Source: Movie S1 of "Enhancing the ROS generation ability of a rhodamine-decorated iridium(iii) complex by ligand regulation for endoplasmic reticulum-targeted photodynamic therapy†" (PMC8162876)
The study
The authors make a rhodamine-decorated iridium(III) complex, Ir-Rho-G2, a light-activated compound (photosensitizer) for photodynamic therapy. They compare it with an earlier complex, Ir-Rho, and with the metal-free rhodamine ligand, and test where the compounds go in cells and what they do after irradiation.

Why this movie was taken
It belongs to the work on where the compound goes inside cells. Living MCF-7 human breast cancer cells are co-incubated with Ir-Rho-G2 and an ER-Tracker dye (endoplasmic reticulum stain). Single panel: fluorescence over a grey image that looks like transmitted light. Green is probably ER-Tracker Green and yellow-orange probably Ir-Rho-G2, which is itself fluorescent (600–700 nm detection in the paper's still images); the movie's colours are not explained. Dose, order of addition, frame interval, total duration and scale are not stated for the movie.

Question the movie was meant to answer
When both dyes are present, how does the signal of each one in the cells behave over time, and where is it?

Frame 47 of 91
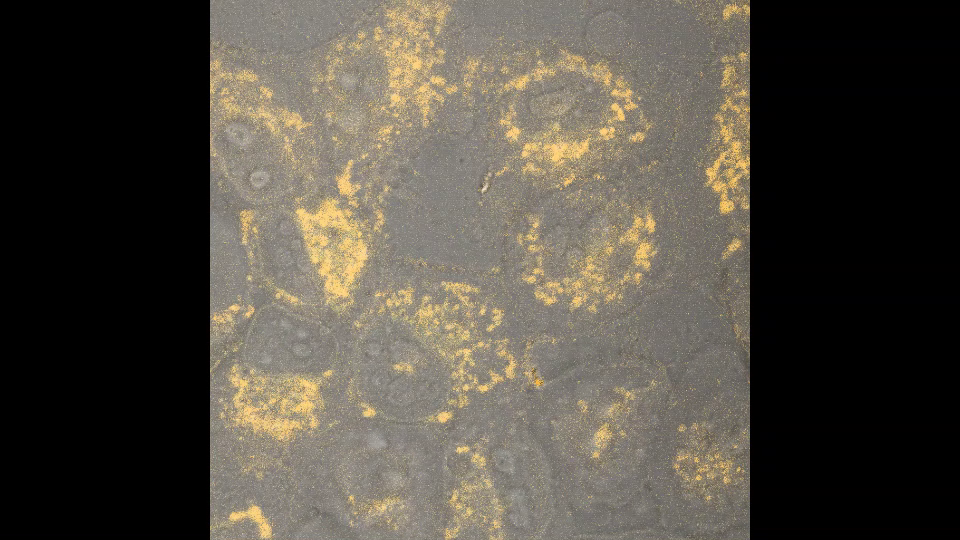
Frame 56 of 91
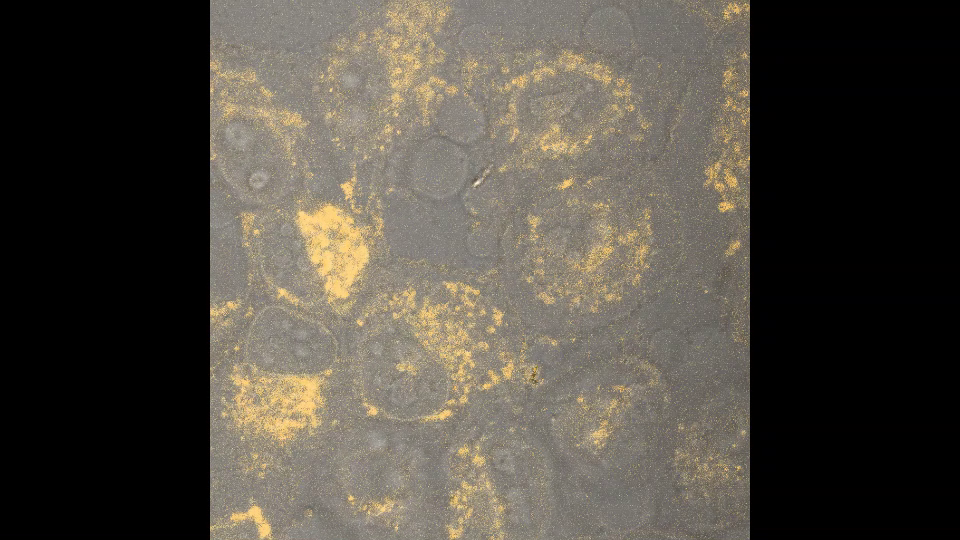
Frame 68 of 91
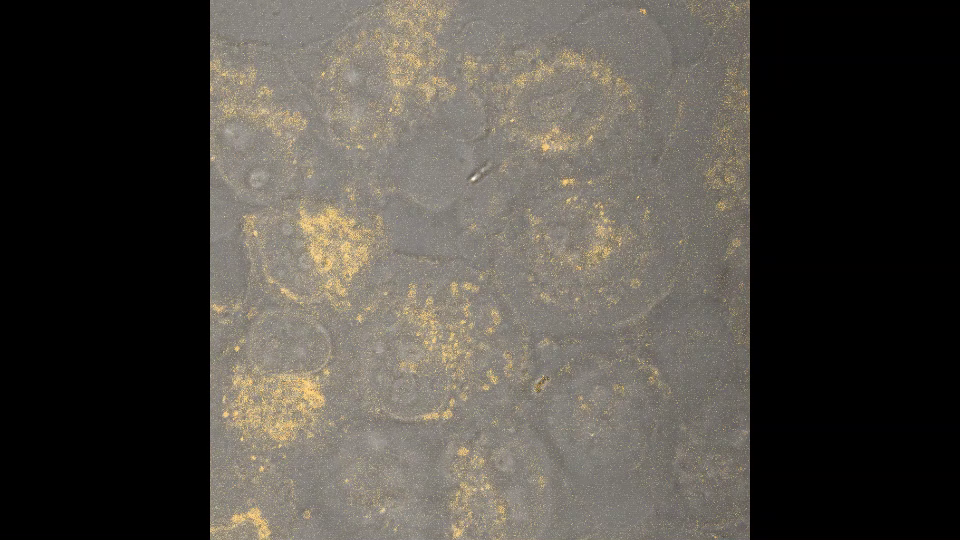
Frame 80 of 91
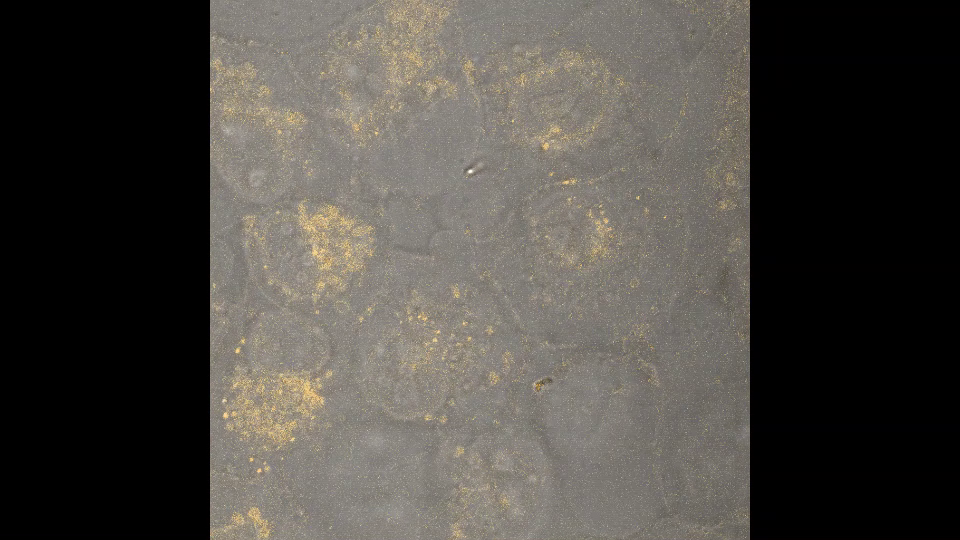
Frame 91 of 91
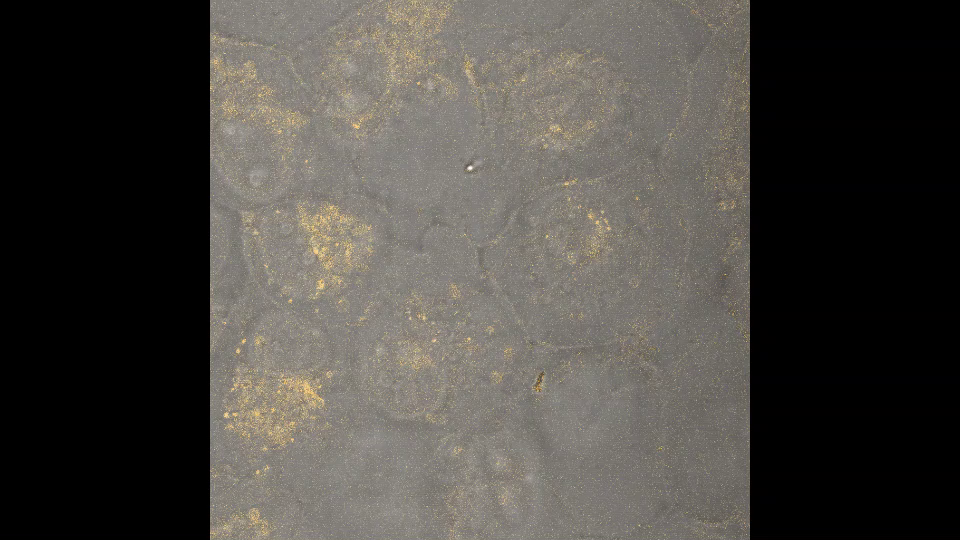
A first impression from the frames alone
Late Ir-Rho-G2 grains include small rings with dark centres. Around frames 67-73 the frames show several grains as small hollow rings, clearest in the far-right-edge cell and the peripheral cytoplasm of the cell below the upper oval nucleus; the notes describe only grains and puncta. Swollen or ring-shaped mitochondria are a known response to oxidative stress. Inference: the complex may be on the boundary of swollen mitochondria or of vesicles, lysosomes or lipid droplets. The rings are near the resolution limit, so defocus or compression may contribute.

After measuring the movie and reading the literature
Two late dye grains look like hollow rings
As photosensitizer-loaded breast cancer cells bleb and deteriorate, two dye-stained bodies in one corner cell look like hollow rings across successive late images, but an unbiased survey of 235 late grains found no such ring, so hollow grains are rare at best and the organelle is unknown.

The first reader saw small hollow rings among the late orange grains in four places and suggested swollen mitochondria. I can support two rings, in one of those places, and cannot name the organelle.

First, what speaks against it. In an unselected survey, 0 of 235 late bodies and 0 of 360 early ones were hollow beyond what planted solid discs give, and 146 of the late ones were clearly centre-bright. Ring-like sites do not become more frequent late. A second unselected test had 9 of 235 late and 3 of 251 early hits, all at centre-bright grains and so probably gaps beside them. The far-right cell, named as clearest, is not confirmed. The cell below the oval nucleus has a clear ring at frame 68 that is not consistent by number. The central cell is equivocal.

What remains is the hooked cell at the lower left. Each image is stored three times, and small rings are blurred out of the colour signal; after subtracting the matching transmitted-light movie, two rings of about 4 px radius are visible from about frame 62 to 86. With the centre chosen in one image and read in its neighbours, 16 of 16 and 15 of 16 late readouts are hollow, and the early ones are not. All eight directions agree, the result survives without background subtraction, and planted solid joined discs gave 0 of 50 hits. A centroid profile supports the lower ring but failed for the upper one. Both bodies were picked by eye, and the unselected survey missed them.

Seen besides: blebs growing in transmitted light, bands and rods becoming separate round bodies, and one circular outline growing in transmitted light. Swelling of dye-bearing bodies in light-damaged cells is the simplest reading of the two rings, but cause and mechanism are untested: there is no dark or dye-free control, no z-stack, no marker in the late frames. The only other movie is the same field without fluorescence.

Mitochondria are not favoured: the authors' stills show many Ir-Rho-G2 grains outside MitoTracker and better overlap with ER-Tracker. Swollen ER, endosomes, lysosomes or lipid bodies fit as well.

The paper uses the movie only for competitive uptake. Tube-to-ring-like change in stressed mitochondria (PMC5762872) and dye-excitation reshaping during imaging (PMC11853634) are known. At most, this is a new case of a known kind, in one cell.

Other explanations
1) Noise and compression in a solid disc: planted single and joined solid discs did not reproduce the two hooked-cell rings; sufficient for the far-right grains and much of the single-frame impression elsewhere. About 10% for the hooked cell, allowing for selection by eye.
2) Gap or loop among separate grains: explains the strict unselected hits (9 of 235, all beside centre-bright grains) and the equally frequent early candidates. Not excluded for the hooked cell, above all the upper ring. About 25%.
3) Transmitted-light ring seen through the merge: real at (452,89), where the transmitted ring is sharp and the dye is not consistently hollow. Not the cause of the hooked-cell rings as measured: transmitted-light subtraction was not needed.
4) Defocus of point-like grains: sharp solid puncta share the images, but depth may differ; no z-stack. About 10%.
If hollow, which organelle: 5) swollen or ring-shaped mitochondria, about 30%; size and rod-to-sphere change fit, but stills show many bright Ir-Rho-G2 grains outside MitoTracker (PC 0.562). 6) Swollen/vesiculated ER, about 35% (ER PC 0.716). 7) Lysosomes, endosomes or lipid droplets, about 35% (lysosome PC 0.246; lipid droplets not among the stains of Fig. 3; ClogP 11.2). These shares are judgement, not measurement.

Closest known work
Nearest, passages opened: PMC5762872: mitochondria go from tubes to ring-looking globules within 10 min of the uncoupler CCCP; most are indented spheres without a through hole; it cites ring mitochondria under oxidative stress and light. Same: tube to hollow-looking round body. Differs: identified mitochondria, chemical uncoupler, EM proof.
PMC11853634 (passages opened): exciting red mitochondrial dyes during live imaging makes fibroblast mitochondria alternate between expanded and constricted, through phototoxicity. Same: imaging light plus red dye reshapes dye-bearing organelles. Differs: verified mitochondria, not rings.
What is left as new: only that two bodies stained by Ir-Rho-G2, in one cell, look hollow; no new principle.
Abstracts only: PMC6009383 (mitochondrial dye as photosensitizer under confocal laser); PMC8623854, PMC12883731 (iridium complexes and paraptosis); PMC13678465, PMC11546839 (paraptosis reviews: swelling of ER and mitochondria). None of these abstracts describes ring-shaped photosensitizer signal.

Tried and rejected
First ring search in colour (R minus B), checks, suggested no rings, but missed most planted small rings, so that negative was discarded. A check returned nothing and was rerun as a check. Persistence of colour ring-like sites (4-44% against 1-2% chance) is not proof: gaps in a static mesh persist too. Brightness-based chains over two or more images: 25 starting in frames 20-41, 33 in 44-62, 14 in 65-89, shuffled mean 4 for the whole movie; three or more: 4, 9, 1; planted discs gave 0-19% false hits in that search. Rounding by axis ratio of two grains: no clear trend (1.07-2.23). Transmitted light is darker at grain centres early and late, so it does not mark late rings. Unselected surveys did not extend the finding beyond the hand-picked pair. Searches 20-22, 26, 27, 38 found no report of ring-shaped Ir-Rho-G2 signal.

